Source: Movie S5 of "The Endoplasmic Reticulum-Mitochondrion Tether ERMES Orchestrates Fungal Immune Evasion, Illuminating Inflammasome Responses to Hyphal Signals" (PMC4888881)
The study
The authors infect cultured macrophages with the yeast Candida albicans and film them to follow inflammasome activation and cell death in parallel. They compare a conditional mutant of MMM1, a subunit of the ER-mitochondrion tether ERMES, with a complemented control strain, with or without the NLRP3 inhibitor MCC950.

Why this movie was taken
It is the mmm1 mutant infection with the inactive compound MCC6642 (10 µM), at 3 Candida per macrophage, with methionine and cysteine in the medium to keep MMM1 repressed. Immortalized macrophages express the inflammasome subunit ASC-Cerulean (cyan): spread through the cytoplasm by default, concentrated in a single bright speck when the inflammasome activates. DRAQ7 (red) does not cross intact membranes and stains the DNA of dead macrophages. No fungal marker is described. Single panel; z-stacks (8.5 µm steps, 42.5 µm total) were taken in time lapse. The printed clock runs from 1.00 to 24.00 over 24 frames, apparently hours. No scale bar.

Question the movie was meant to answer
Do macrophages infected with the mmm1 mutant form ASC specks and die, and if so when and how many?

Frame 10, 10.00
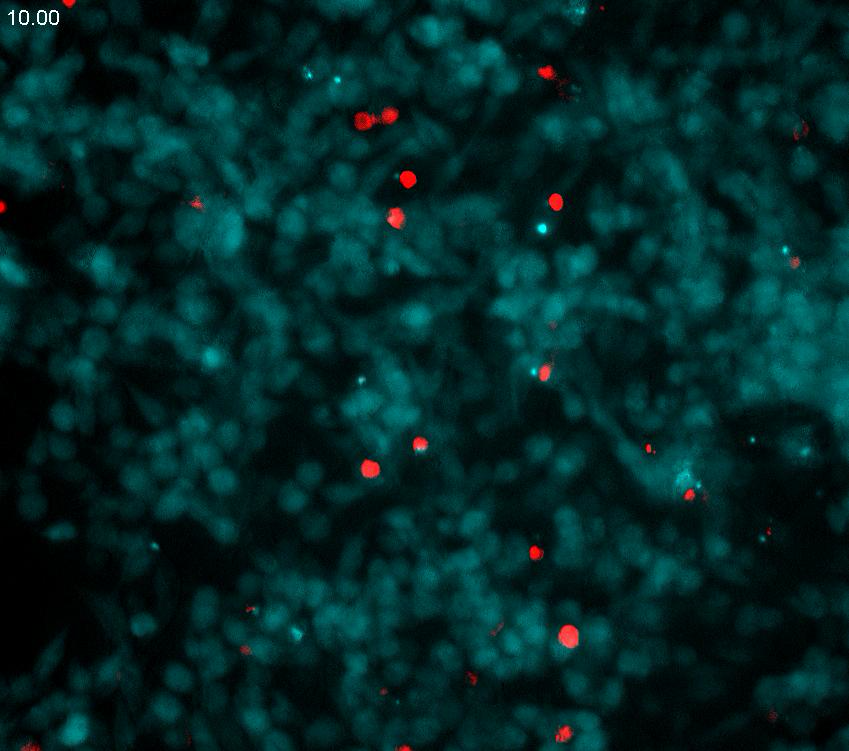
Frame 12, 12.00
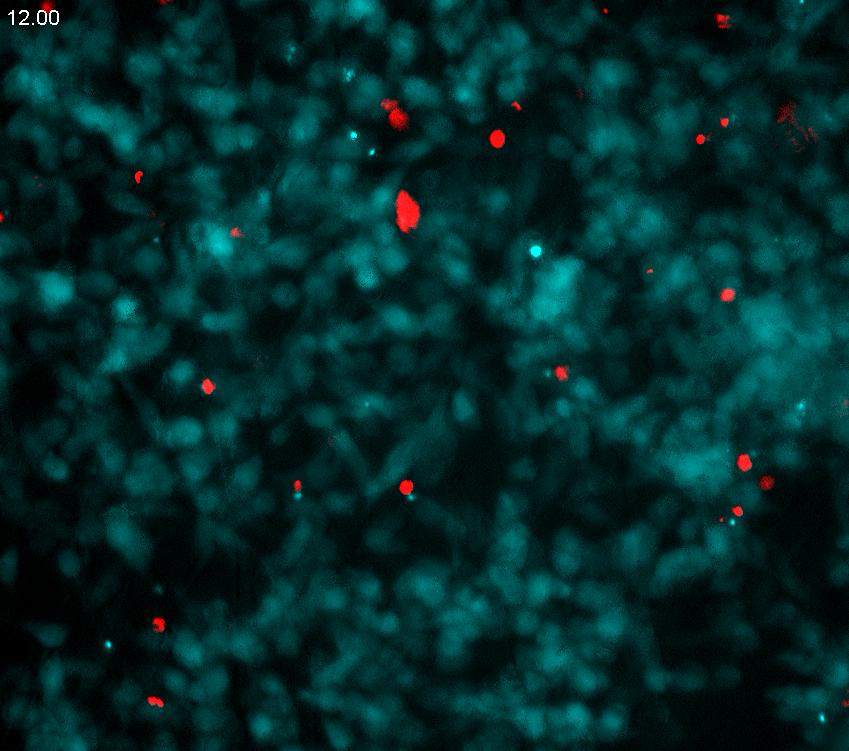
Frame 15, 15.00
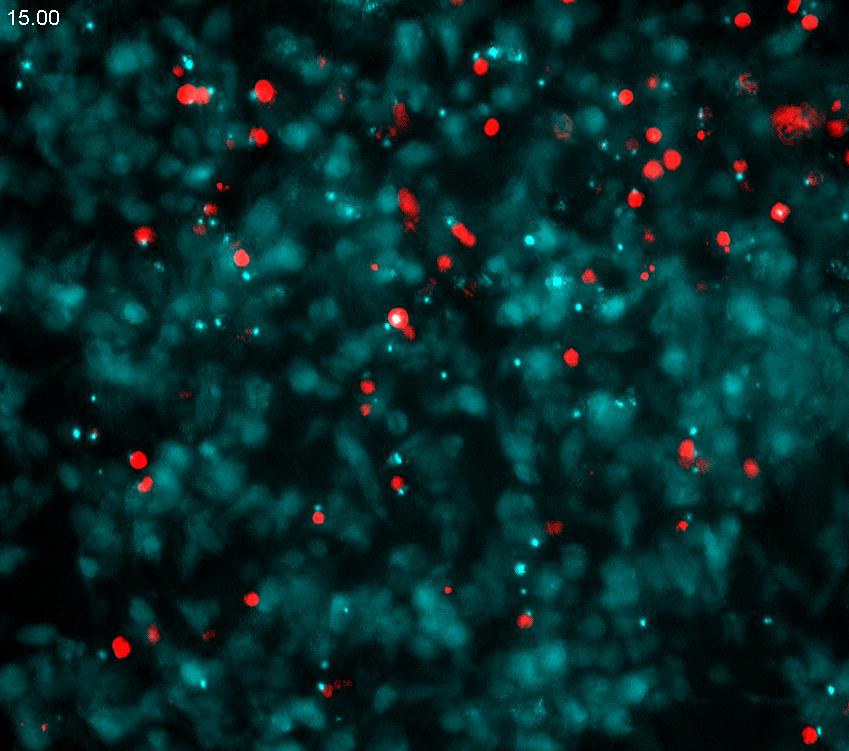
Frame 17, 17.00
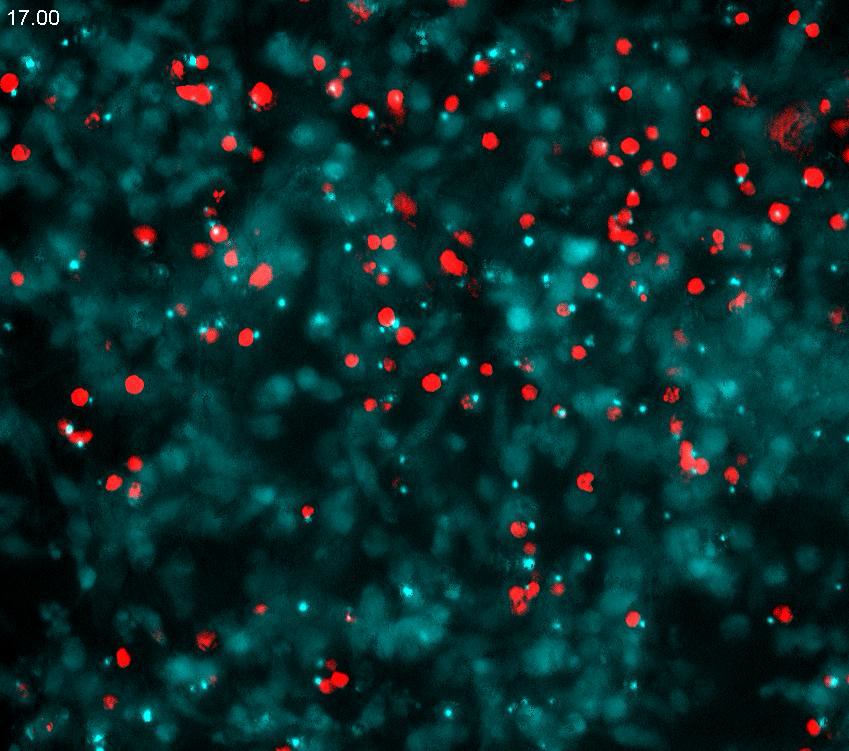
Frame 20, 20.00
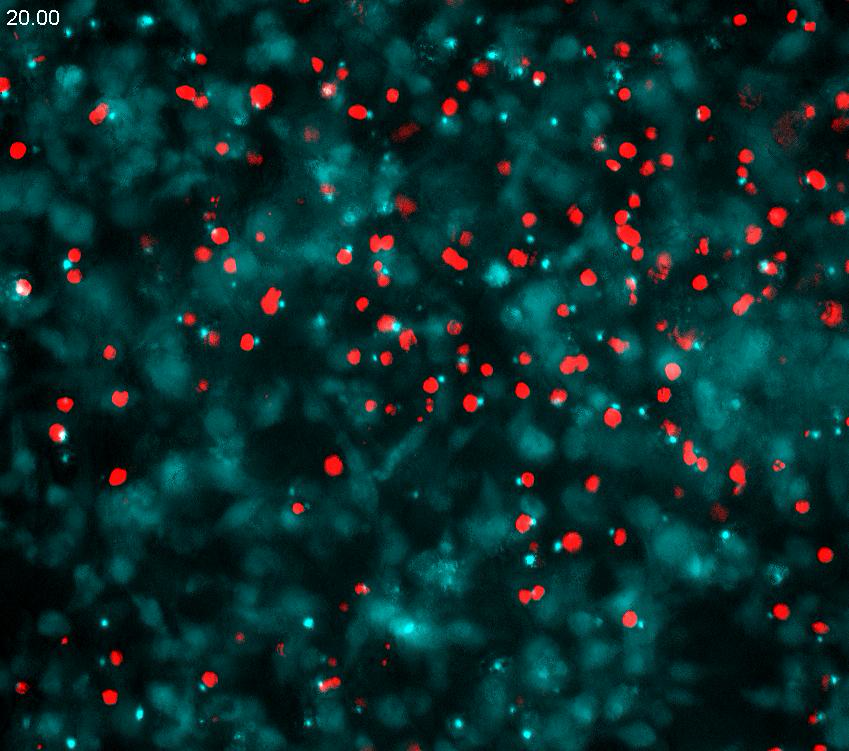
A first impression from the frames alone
Macrophages switch from hours of isolated firing to a near-synchronous inflammasome wave just as they stop moving. Seen: for about 12 hours specks and deaths occur singly. New deaths appear at 13.00, ASC specks multiply by 14.00 across the field, and DRAQ7 nuclei pass 100 by 17.00. From 13.00 both living cells and corpses hold position from hour to hour, unlike before. The arrest coincides with or slightly precedes the specks and includes cells that keep diffuse ASC, so it is not simply immobility of dead cells. Inference: a layer-wide threshold is crossed, such as glucose or ATP shortage or physical trapping by fungal growth, and speck formation follows from it. A medium or stage disturbance near 12.00 is an alternative.

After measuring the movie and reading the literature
Candida-infected macrophages freeze in place, even without NLRP3
In 4 of 4 fluorescence movies of macrophages infected with Candida, the cell layer stops rearranging from hour to hour, about 8 hours earlier with the control fungus than with the mutant and also when the NLRP3 inflammasome is blocked; why it stops, and whether it matters for inflammasome activation, is untested.

Three tests the causal claim needs could not be run: heat-killed or uninfected movies, glucose measurement or rescue, and labelled fungi. One that could be run came out against it: in 16 of 16 block comparisons, patches that locked earlier did not gain more specks.

What is seen. Macrophages carrying the mmm1 mutant stay quiet for half a day. Specks number about 20 per field from hours 4 to 12, then 37, 76, 126, 153 and 170 at hours 13 to 17; DRAQ7 nuclei follow, 19 at hour 12 and 116 at hour 17. This 4-5 hour ramp is the paper's own result, plotted in Fig 4A and 4C and read there as a threshold.

The arrest is real and I did not find it in the parts of the paper I read. Until hour 12 the cyan texture cannot be followed between frames; by 13->14 it locks, correlation 0.42 to 0.78, also in patches without specks or DRAQ7. Dead nuclei lock too: 0-11% re-found in place before, 50-71% by hours 14-17. Global shift does not explain it. Specks reach half-rise 1-2 frames later, a small lead in one hourly movie.

Arrest recurs in 3 of 3 other ASC movies. Both control-strain movies lock at 4->5 h, including the one with MCC950 and almost no strong specks. So NLRP3 is not required there, and the late death wave comes about six hours later in both. The pairing of arrest with a big speck wave is found in the main movie only. Measurements that cut the other way: control-strain specks also rise to a peak at hour 4, just before that arrest; 95 nuclei were already stained by then; and mmm1 with MCC950 slows only gradually, overlapping its deaths. Inflammasome activity may therefore contribute, and one movie per condition cannot exclude it.

What is inferred. For the specks, fungal load and glucose shortage are plausible: the nearest paper opened, PMC7433900, shows in the same reporter cells a late NLRP3 wave mostly when glucose is below 1 mM, though not for mmm1. For the arrest, fixing by the hyphal web fits the stopped corpses and brightfield timing, but those are other cells at higher MOI, and one movie has an image break.

Conclusion: the wave is published and its probable cause was published later. What may be new is only the arrest, its strain-dependent hour and its occurrence under NLRP3 inhibition, in four movies, cause untested.

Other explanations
1. Stage or medium disturbance near 12 h: unlikely (0.05). No persistent shift; arrest at other times in the other 3 movies, which the paper says were analysed in parallel. Acquisition log unavailable.
2. Immobility only of dead or speck-bearing cells: rejected for the main movie by speck-free, DRAQ7-free blocks, but committed, still unstained cells could contribute.
3. Inflammasome activation causes the arrest: rejected as necessary by S4 (1 of 1). It may contribute elsewhere: S3 specks rise 85, 96, 123 at hours 2-4, just before its arrest, and mmm1+MCC950 slows more gradually than mmm1 (17, 14, 10, 7 px at 12->13, 13->14, 17->18, 20->21). One movie per condition (0.3).
4. Arrest causes specks: not supported. 16 of 16 block tests null; S3 had 82-93 spots at hours 1-3, before its arrest; S4 arrests almost without strong specks, though MCC950 blocks specks downstream, so S4 does not test this direction.
5. Paper's explanation (delayed hyphal elongation and glucan exposure reaching a threshold): possible for the wave; does not address arrest.
6. Crowding by macrophage growth alone: does not predict the strain difference; untestable without an uninfected movie (0.1).

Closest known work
PMC7433900 (opened in passages; same laboratory, same ASC-mCerulean cells) is the nearest: late NLRP3 wave with poor hyphae or low MOI, most specks when glucose is below 1 mM, MCC950 reduces specks but has little effect on death. Differs: clinical isolates, not mmm1; no motility in the passages read. Left as new: only the layer-wide arrest, its strain-dependent hour and its presence under MCC950.
PMC4888881 (source, opened): same speck and death wave and threshold idea; no motion in the parts read.
Abstracts only, not opened: PMC3430961 (hyphae inhibit macrophage division), PMC3305454 (early migration towards Candida), PMC4873978 (glycolysis supports macrophage migration), PMC4949445 (F-actin dampens NLRP3).

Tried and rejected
Global drift. Loose speck threshold: at 25, late S6 gives about 100-110 objects, at 40 only 31-40 and at 60 about 20; S4 gives 59 objects at hour 10 at threshold 25 but at most 4 at 40 in the sampled frames. S6 therefore has some MCC950-resistant specks, as Fig 4A also shows. Speck proximity as cause of arrest and local arrest predicting specks: both negative. Deaths before arrest: S3 already has 95 nuclei at hour 4 of about 378 final and S4 56 of about 393, so arrest does not precede all death; in S6 arrest and deaths overlap. Late S3 and S4 rest on few usable blocks (9-24 per pair). BMDM: S2 stabilises gradually from about 10 h with little death; S1 jumps at 6-7 h across an image break (0.18 at 6 h), so inconclusive. A check returned nothing; redone as a check. Correction to my first draft: 93 spots in S3 is hour 3, not hour 5.

